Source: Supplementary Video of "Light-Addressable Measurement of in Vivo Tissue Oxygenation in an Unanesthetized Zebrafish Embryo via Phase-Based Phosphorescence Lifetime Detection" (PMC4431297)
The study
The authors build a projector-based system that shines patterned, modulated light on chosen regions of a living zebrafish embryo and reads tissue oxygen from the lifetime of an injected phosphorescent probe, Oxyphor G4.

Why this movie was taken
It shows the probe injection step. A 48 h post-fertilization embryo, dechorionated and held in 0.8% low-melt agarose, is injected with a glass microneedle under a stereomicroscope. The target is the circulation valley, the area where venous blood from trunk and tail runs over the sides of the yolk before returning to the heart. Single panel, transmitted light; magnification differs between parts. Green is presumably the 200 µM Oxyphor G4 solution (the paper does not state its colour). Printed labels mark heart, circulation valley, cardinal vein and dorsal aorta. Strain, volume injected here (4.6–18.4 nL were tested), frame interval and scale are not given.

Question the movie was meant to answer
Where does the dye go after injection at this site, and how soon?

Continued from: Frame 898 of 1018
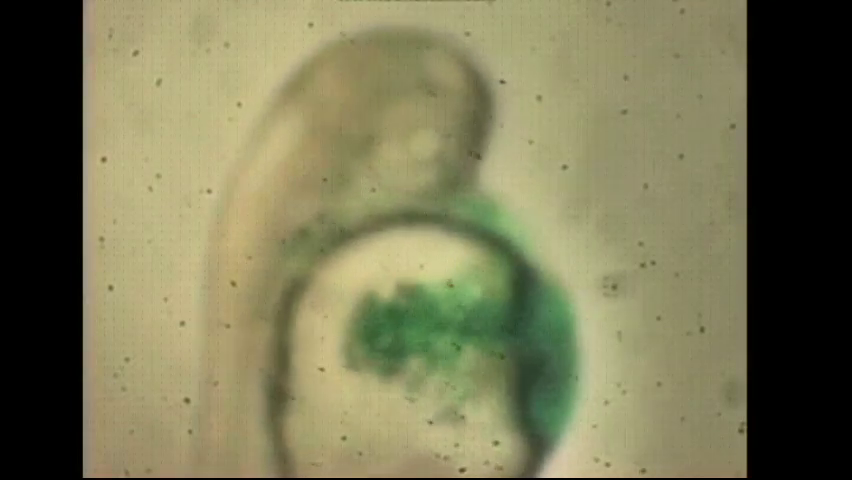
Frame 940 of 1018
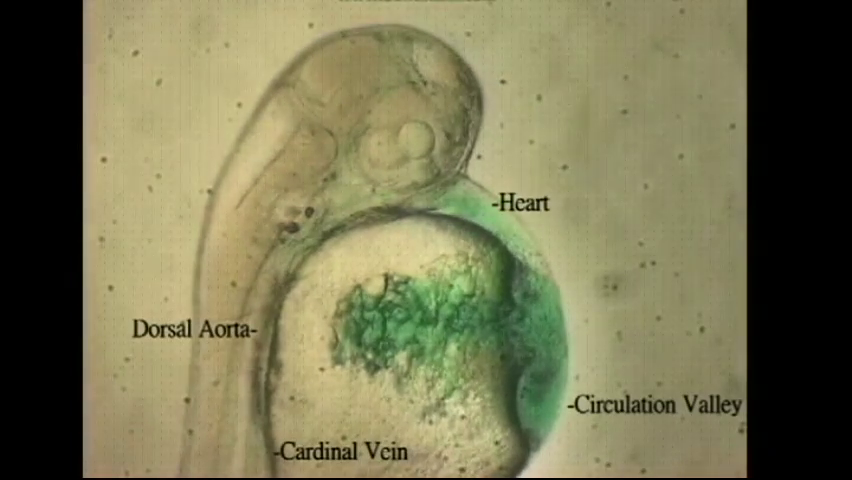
The heart is probably beating within a dye-tinted surround. With focus restored, a denser, rounded patch beside the heart label separates from the paler zone reaching the skin and changes between compact and drawn-out shapes, while the adjacent yolk margin holds still. Its loss in the last notes was therefore optical. Probe-laden blood in a chamber would look like this. The paler zone is probably pericardial fluid carrying leaked probe, though a thin venous sheet could also produce it.

The valley dye now looks speckled, with a grainy border on its heart-side end. The border grains keep their places, so they are not cells being carried to the heart, and may be fixed tissue or stalled blood cells. Only the faint speckle in the middle of the pool shifts, and slowly, which could be sluggish cells or compression. Vein and leaked fluid therefore both remain possible. A smooth-rimmed lobe at its tailward end, with a few fixed dark grains, may be a separate pocket.

The yolk deposit resolves into a net around rounded masses, supporting dye held between yolk globules. Faint tint persists beneath the eye and along the ventral trunk, but aorta and vein remain unseparated, leaving arterial delivery inferred.

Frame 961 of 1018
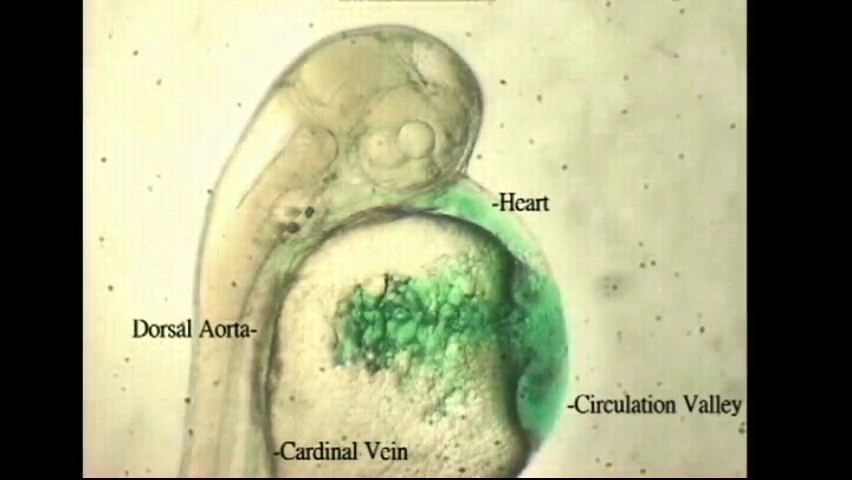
The embryo's probe pools stay in place. The lamp brightens partway through, making all the dye look more vivid, but the yolk deposit and valley crescent keep their borders, so this is not new accumulation.

The heart is probably still beating. Beside its label, the dye-rich patch changes from diffuse to a rounded form with a paler rim, then becomes less distinct, while the eye and yolk margin stay fixed. A chamber filling with probe-laden blood would do this, although the changing light prevents any reading of beat strength or rate.

The extra light shows the yolk deposit more clearly as dye outlining rounded, paler masses, supporting the view that injected fluid is trapped between yolk globules. Faint tint persists along the yolk margin behind the head and toward the trunk, but even now no separate dye-filled aorta emerges. Any circulating probe is therefore much more dilute or in thinner layers than the local pools, and arterial delivery remains inferred.

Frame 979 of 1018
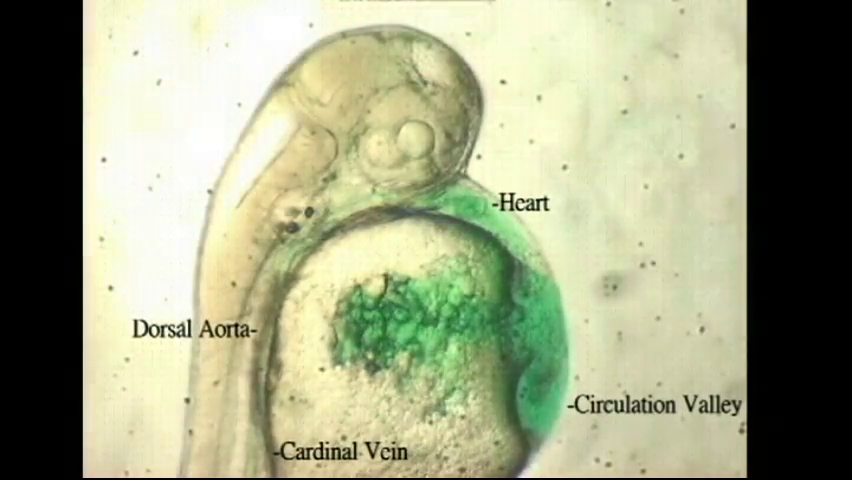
The heart is probably still beating within its probe-tinted surround. Its dye-rich patch first lies compact beside the yolk margin, then from about frame 967 to 973 becomes denser and draws out toward the heart label, where it ends as a rounded, darker-rimmed form. The eye and yolk margin stay still, so the change is local, as expected when a chamber fills with blood carrying probe. Filling thus takes fewer than ten frames, a small part of the roughly 30-frame cycle seen earlier. Which chamber this is cannot be told.

The valley looks slightly deeper and more even in tint, but its outline is unchanged while the lighting still shifts, so this is not new probe. In its tailward lobe, a few dark grains keep their places beneath the same pale rim. Blood cells in flow would be replaced, so this lobe is probably a stagnant pocket, perhaps with trapped cells, even if blood passes elsewhere. The yolk deposit stays locked around the same globules, and the trunk still shows no separately dye-filled aorta.

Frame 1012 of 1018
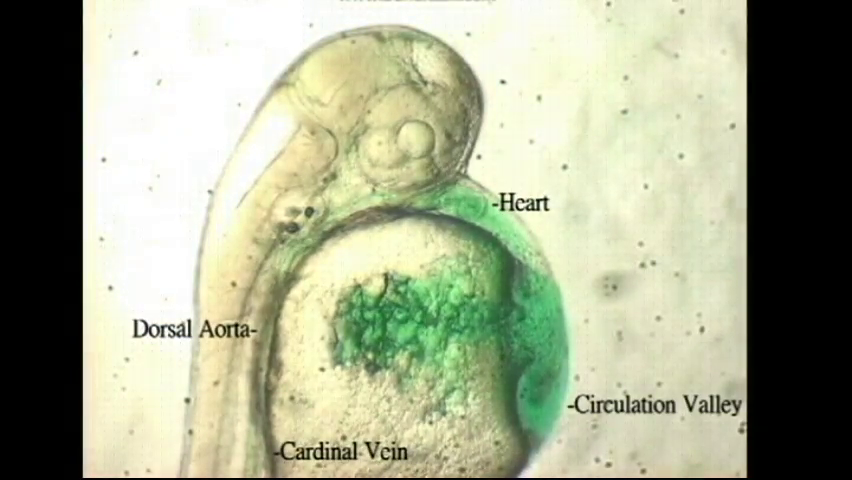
The heart is almost certainly still cycling. Beside its label, the rounded end of the dye-rich patch stays full until about frame 987, pulls back by 989 to 995, then returns as a rimmed, ring-like form by about 1000, while the eye and yolk margin stay fixed. The previous withdrawal was near frames 959 to 965, so the cycle again lasts about 30 frames. This regular return to a similar shape fits a chamber emptying and refilling within a tinted surround better than one-way seepage through pericardial fluid.

The valley regains its speckle, mainly toward the heart, without changing its outline. In the middle of the pool the speckle alters gradually, which sluggish blood cells in dyed plasma could do, as could compression. The dark grains in the tailward lobe keep their places throughout, supporting a stagnant pocket there.

The yolk deposit still outlines the same globules. By now, then, probe reached the heart region soon after entering the valley, but much stayed in yolk and valley. With no separately dye-filled aorta, systemic arterial delivery remains probable, not shown.

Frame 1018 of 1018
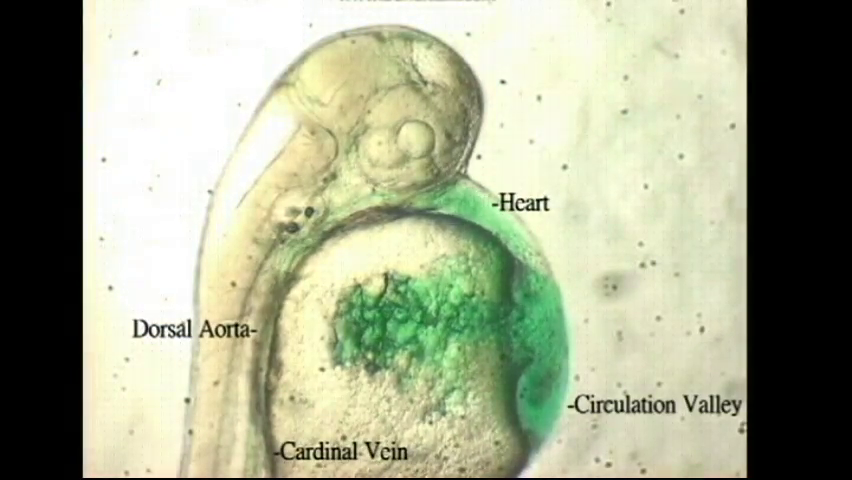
The heart is almost certainly contracting again within its probe-tinted surround. The ring-like rounded end beside its label first loses its rim, then disappears, leaving a smaller, smoother dye-rich patch nearer the yolk margin and eye, while both of those hold still. A chamber emptying and drawing its wall away would look like this, although the wall could also be swinging out of focus. This withdrawal takes only a few frames and comes about 26 frames after the last one, as the next beat of the same rhythm. The rhythm cannot be turned into beats per minute without the frame interval; in other work at 28 °C embryonic hearts average about 197 per minute (PMC7005164). The paler tint remains where the rounded end had been, so it probably lies outside the chamber, which favours probe in pericardial fluid, though a thin venous layer is still possible.

In the valley's tailward lobe, a few dark grains still keep their places, again as expected of a stagnant pocket. Valley and yolk deposits are otherwise unchanged, and no separate dye-filled aorta appears: local delivery and pumping are supported, arterial delivery is not demonstrated.

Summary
In a 48 h zebrafish embryo, venous blood crosses the yolk just beneath the skin to reach the heart, so a probe entering this channel should be pumped onward. The skin stretched with the pressed yolk in two pushes, then recoiled along the needle by frame 79, consistent with puncture. Probe was first released near frame 213, into viscous yolk without flow. It spread fast for about 40 frames, then grew in further steps, by about three quarters in area up to frame 381, and stopped growing once the needle was out. The needle then pushed out the yolk margin; probe appeared in the valley near frame 405, beside the heart near 411 and along the head-side yolk margin by about 420. A tinted band then advanced tailward, behind the yolk by about 450 to 460 and down the ventral trunk to the edge of view by roughly 515 to 545, continuing after the needle left the yolk near 475. The valley pool kept widening with the needle out, beside an indented yolk margin. A dye-rich patch beside the heart cycled about every 28 to 30 frames, against about 20 before injection, so the heart was beating and perhaps slowed, unless playback speed changed. The recording jumps between frames 869 and 871, so time there is unknown. Frame interval is unknown.

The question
Partly answered. Probe went first into yolk (from about frame 213), then into the valley (405), and within about six frames, less than one heartbeat, to the heart region. It took roughly another 100 frames, some four or five beats, to run down the visible trunk. The tailward filling and its continuation after needle withdrawal favour pumped delivery through the dorsal aorta over venous return or injection pressure alone. However, aorta and vein cannot be separated, backward filling of the vein, pericardial leakage or tissue spaces could explain some of the tint, and no blood cell was tracked. Faint lines near the eye suggest head vessels but do not prove arterial delivery. Much of the probe remained in yolk and valley at frame 1018. Delay in seconds cannot be given without the frame interval.

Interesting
First, the yolk deposit grew only during injection, then held its area and, when resolved (frames 940 to 1018), outlined rounded masses. Yolk may split along globule boundaries and trap the probe, which could bias oxygen readings there. Binding seems less likely, because Oxyphor G4 does not cross membranes and works with or without albumin (PMC4549327). Confinement is clear; its cause is uncertain. Inject inert dextrans of several sizes and measure recovery after photobleaching.

Second, the valley pool roughly doubled in width between frames 471 and 597 and gained about 15% more by 701, at constant scale and mostly with the needle out, although flow should clear a free bolus. Dark grains in its tailward lobe stayed fixed (frames 915 to 1018). It could be a distended, sluggish vein or fluid leaked beneath the skin; I am unsure which. Image endothelial and red-cell reporter embryos during injection, comparing volumes.

Third, the skin stored load, recoiled quickly, crept, and gripped the needle (frames 46 to 178), and no plume was seen after withdrawal. Elastic closure probably sealed the hole; active wound contraction is possible. Confidence is moderate. Compare membrane-labelled skin with and without myosin inhibition.

